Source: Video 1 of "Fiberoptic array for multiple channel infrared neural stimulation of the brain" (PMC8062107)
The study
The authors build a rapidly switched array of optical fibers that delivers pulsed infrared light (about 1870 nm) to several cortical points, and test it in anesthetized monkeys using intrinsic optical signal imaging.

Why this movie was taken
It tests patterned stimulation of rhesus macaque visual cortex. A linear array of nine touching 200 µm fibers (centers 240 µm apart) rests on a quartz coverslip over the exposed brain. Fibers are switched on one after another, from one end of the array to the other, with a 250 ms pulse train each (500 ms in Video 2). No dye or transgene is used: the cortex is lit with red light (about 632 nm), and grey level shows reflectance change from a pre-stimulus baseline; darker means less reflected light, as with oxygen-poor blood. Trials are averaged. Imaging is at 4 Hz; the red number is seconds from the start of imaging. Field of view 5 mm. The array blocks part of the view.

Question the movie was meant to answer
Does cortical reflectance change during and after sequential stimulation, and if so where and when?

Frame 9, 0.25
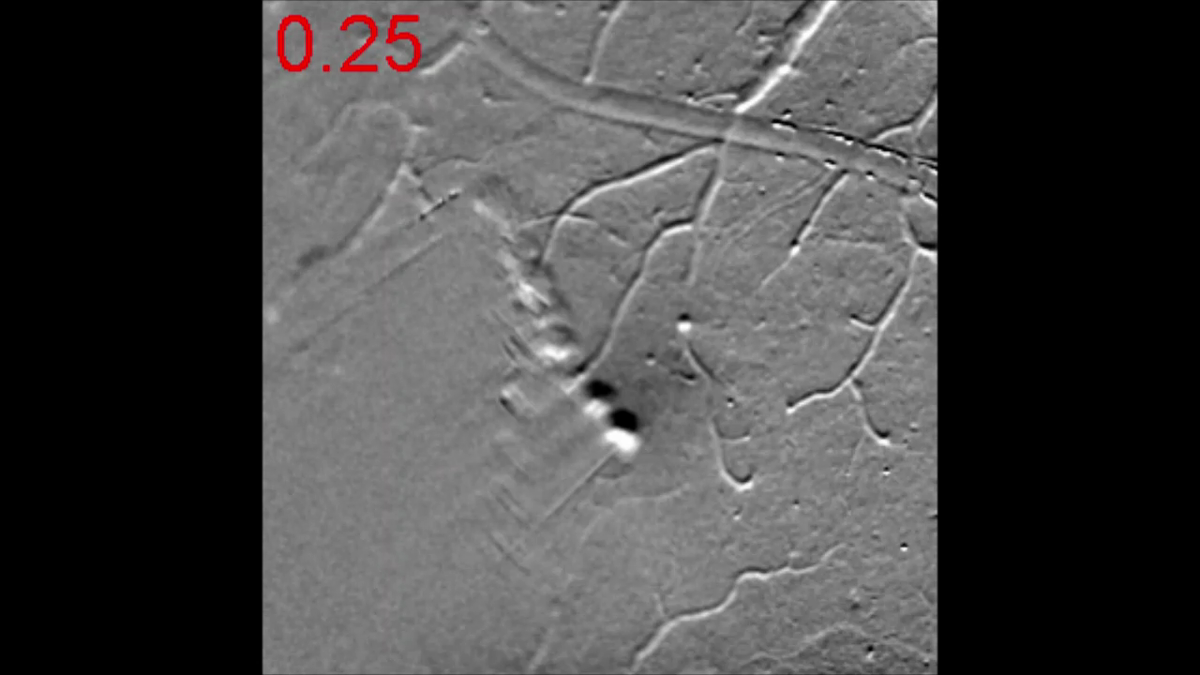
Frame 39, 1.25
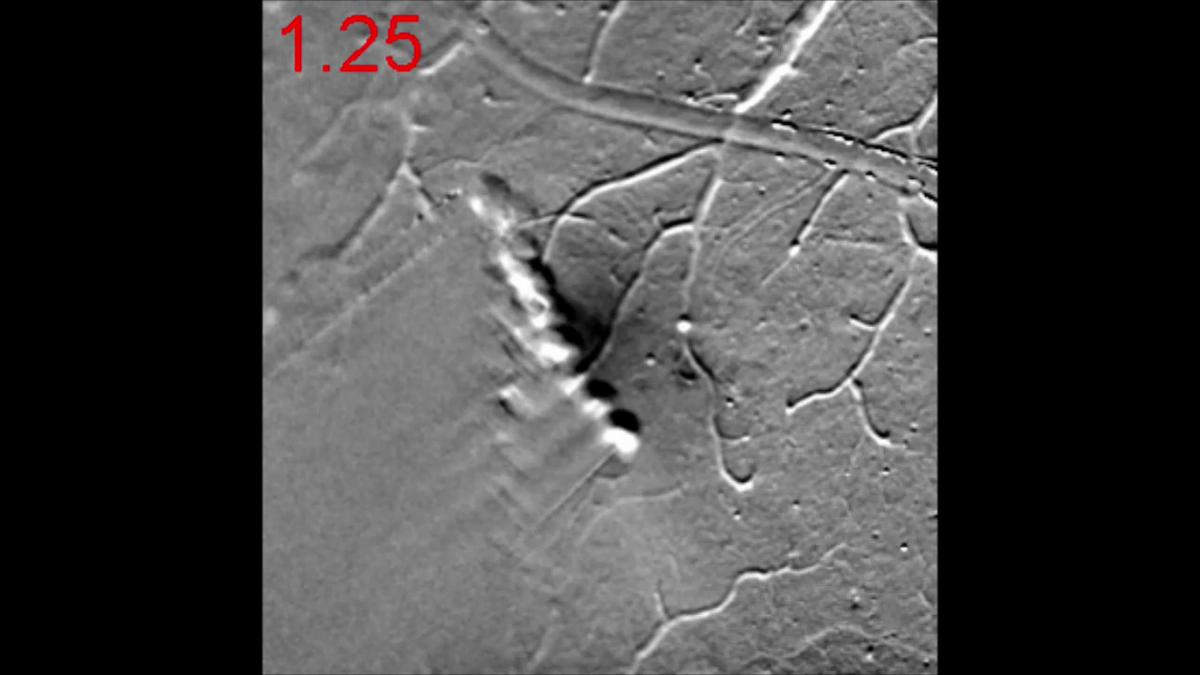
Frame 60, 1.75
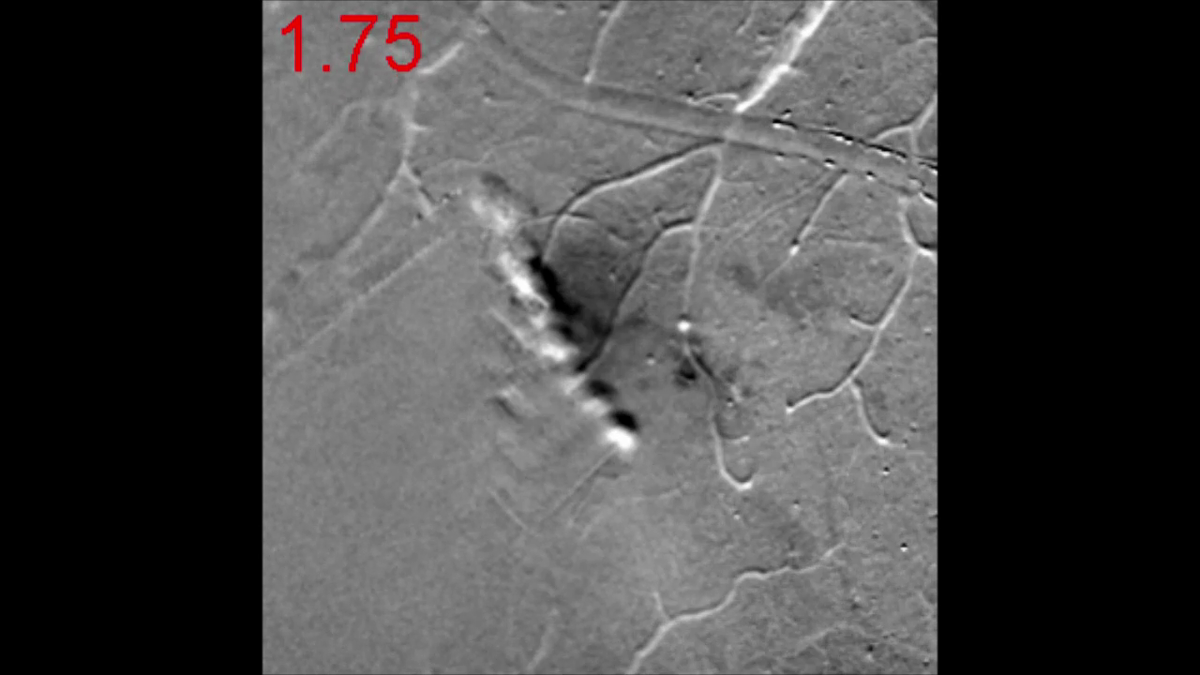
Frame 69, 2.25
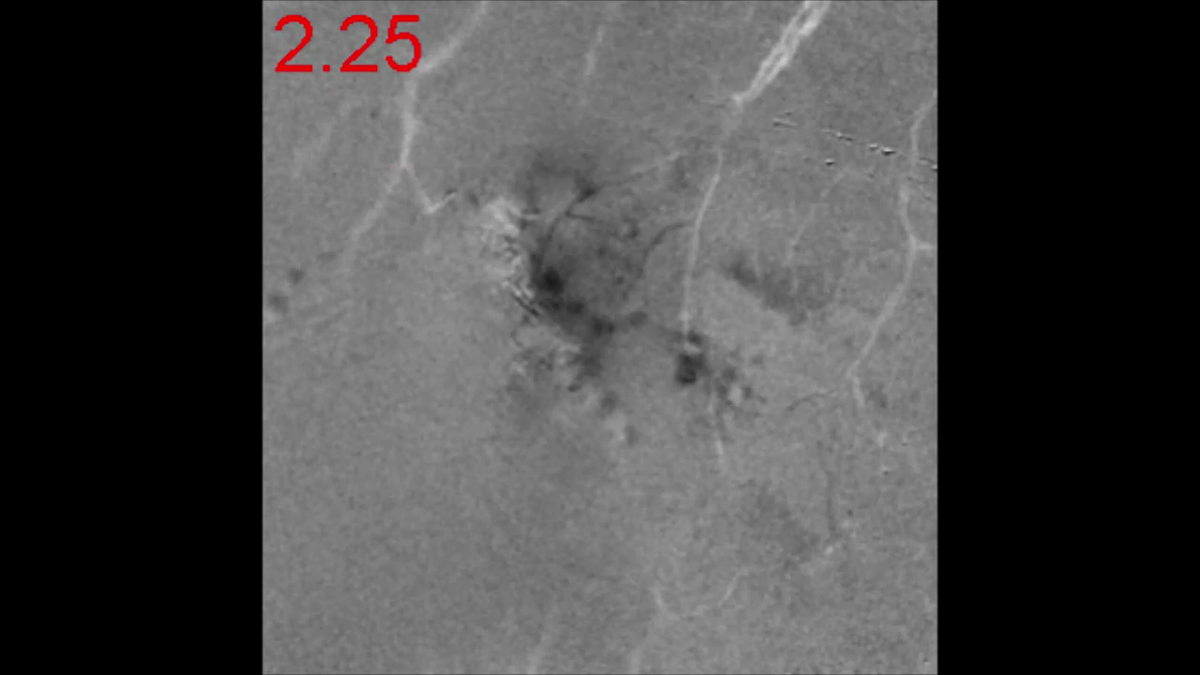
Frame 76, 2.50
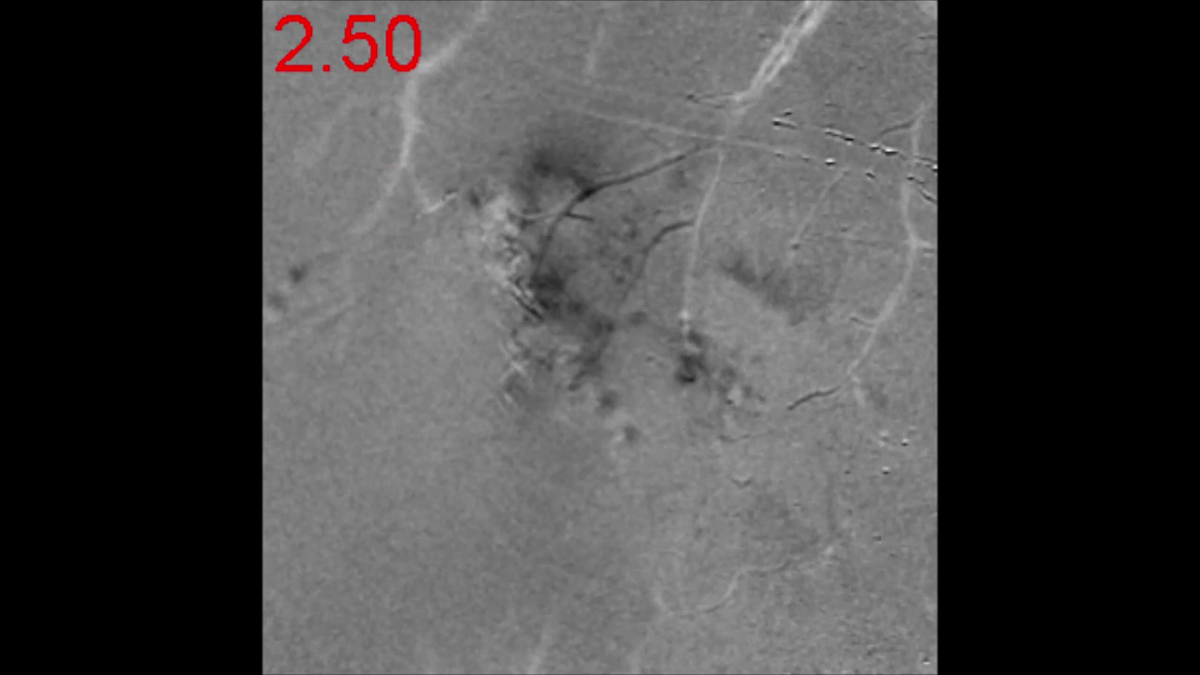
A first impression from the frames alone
Cortical darkening travels along the array at nearly the switching pace, and each site recovers separately. Frames: the darkening peaks near 0.75 s beside the lower fibers, 1.50 s beside the middle ones and 2.75 s beside the uppermost. It keeps moving while brain displacement falls (1.25 to 2.25 s), and each site then clears. My earlier measurement, about 0.28 s per fiber, is close to the 0.25 s given to each. Inference: one-fiber-at-a-time stimulation drives a local rise in deoxyhemoglobin or blood volume, or a scattering change, at each step. It does not spread as a self-propagating wave.

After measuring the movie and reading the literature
Brain darkening follows the laser fibers in order
When laser fibers resting over monkey visual cortex fire one after another, a dark patch appears in the tissue beside each fiber in turn, and in the companion movie, where each fiber gets twice as long, the patch travels about half as fast, as the authors already reported and plotted.

Infrared pulses on cortex evoke a local drop in red-light reflectance. Here nine fibers fire in turn and the reader saw a dark patch travel along the row. The tests that would settle the cause most directly (reversed order, shuffled order, laser-off trials) are not among the movies, so I used the companion movie.

The observation is real. The file holds 27 distinct images, and most of what changes in them is brain motion with a period near 2.8 s. With that removed, all nine sites about 0.5 mm from the tips darken, in order in 7 of 8 steps, at 0.274 s per fiber (leave-one-out 0.258-0.305). That correction used the expected laser times, so I repeated it without them: 0.281 s. The lowest two sites are weak and out of order. No ordered sequence appears 1.8-2.1 mm away or on the occluded side, though partial order persists to 1.2 mm. 'Each site recovers separately' needs narrowing: half-recovery comes in order, but darkening lasts 1.4-1.8 s, so several sites are dark together, and the recovery pace depends on where it is measured.

The companion movie has the same field and direction with 500 ms per fiber. Nine of nine sites darken, again in order in 7 of 8 steps, at 0.571 s per fiber, or 0.572 without laser times; one over-corrected version gives 0.511. Doubling the dwell time halves the speed, which a wave with its own velocity would not do, and it supports the main movie being Video 1. Local drive at each step is therefore supported, in 2 of 2 movies from what looks like one preparation. What darkens the tissue (deoxyhemoglobin, blood volume, scattering, heating) is untested.

The source paper already says this. Activation moves from fiber 1 to fiber 9 'paralleling the order of stimulation', as a streak whose trailing edge clears a few seconds later. Fig. 4b plots each fiber with its laser bar; Figs. 2 and 3 show single-fiber responses. Fig. 1 and the supplement show only the device. A cat study I opened also reports activations shifting in order along a linear array.

What is left as new is minor: the 250 ms pace in numbers, the two-speed comparison, and a caution that the movie clock may be about 1 s off the figure clock (inference). A step longer than the drive might hint at interaction between neighbors, but onset times show no clear excess. This is a designed and already reported result.

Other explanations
1) Self-propagating wave with its own speed: about 2%. For: ordered movement along the array. Against: speed halves when the switching interval doubles, same tissue and direction. Untested: reversed order.
2) Brain motion or breathing: about 1%. For: one component explains 79% of far-field variance in the main movie and 58% in SD002, with a period near 2.8 s, and it shifts raw peaks at upper sites. Against: the order survives five versions of correction or none; motion timing is similar in both movies while the pace differs.
3) Optical artefact (laser light in the camera, clipping): about 1%. For: up to 0.6% of pixels clip. Against: it is darkening that peaks late and outlasts the 0.25 s train (1.4-1.8 s).
4) Direct heating of vessels or tissue as a substantial part of the local mechanism: perhaps 25-35% (inference). For: 0.7 J/cm2 in Fig. 4, and Fig. 3j shows the activated area rising about 3-fold at 0.64 J/cm2, which the authors call probably nonspecific thermal effects. It predicts the same sequence, so it does not compete with the stepwise-drive claim.

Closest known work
PMC8062107 (opened, nearest): the source paper; same sequence, direction, streak and lag described, plotted for 500 ms and filmed for 250 ms. Left over: only the numerical pace at 250 ms and the explicit two-speed comparison. PMC11297274 (opened, passages): multipoint infrared stimulation in cat visual cortex; single fibers of a linear array give activations shifting in topographic order, peaking 1-1.5 s after onset and returning to baseline; also uses slow, fast, forward, reverse and random orders, but there the passages read concern changes in responses to gratings, not a travelling patch. PMC4644798 (not opened): review of focal electrical and optical stimulation with imaging in monkeys. PMC11125280 (not opened): two-photon calcium responses to infrared stimulation in mouse cortex.

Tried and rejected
Raw minima: upper sites jump to about 3.2 s with the motion maximum. Motion correction using expected laser times: circular, so replaced as the main check by versions without them; result unchanged. Two-component correction: unchanged in the main movie, weaker in SD002 (0.511 s/fiber, 6 of 8 steps), because the second component there is a slow drift that may hold signal. Darkness-weighted centroid: right direction, but biased by strong middle sites. Bands nearest the tips (25-45 px): dominated by fiber-edge motion. Strips at 0.89 and 1.18 mm were not clean negatives, and 1.48 mm was ambiguous (r 0.42 and 0.56), so only 1.78 and 2.07 mm and the occluded side are used. My earlier statement that all sites were within 2 grey levels of, or brighter than, the first frame at 5.0-5.25 s was from uncorrected values; corrected, site 9 still holds 10% of its peak at 5.0 s and the lower sites overshoot brighter. Direct alignment of the movie to Fig. 4 was not possible, as figure files were not on disk.

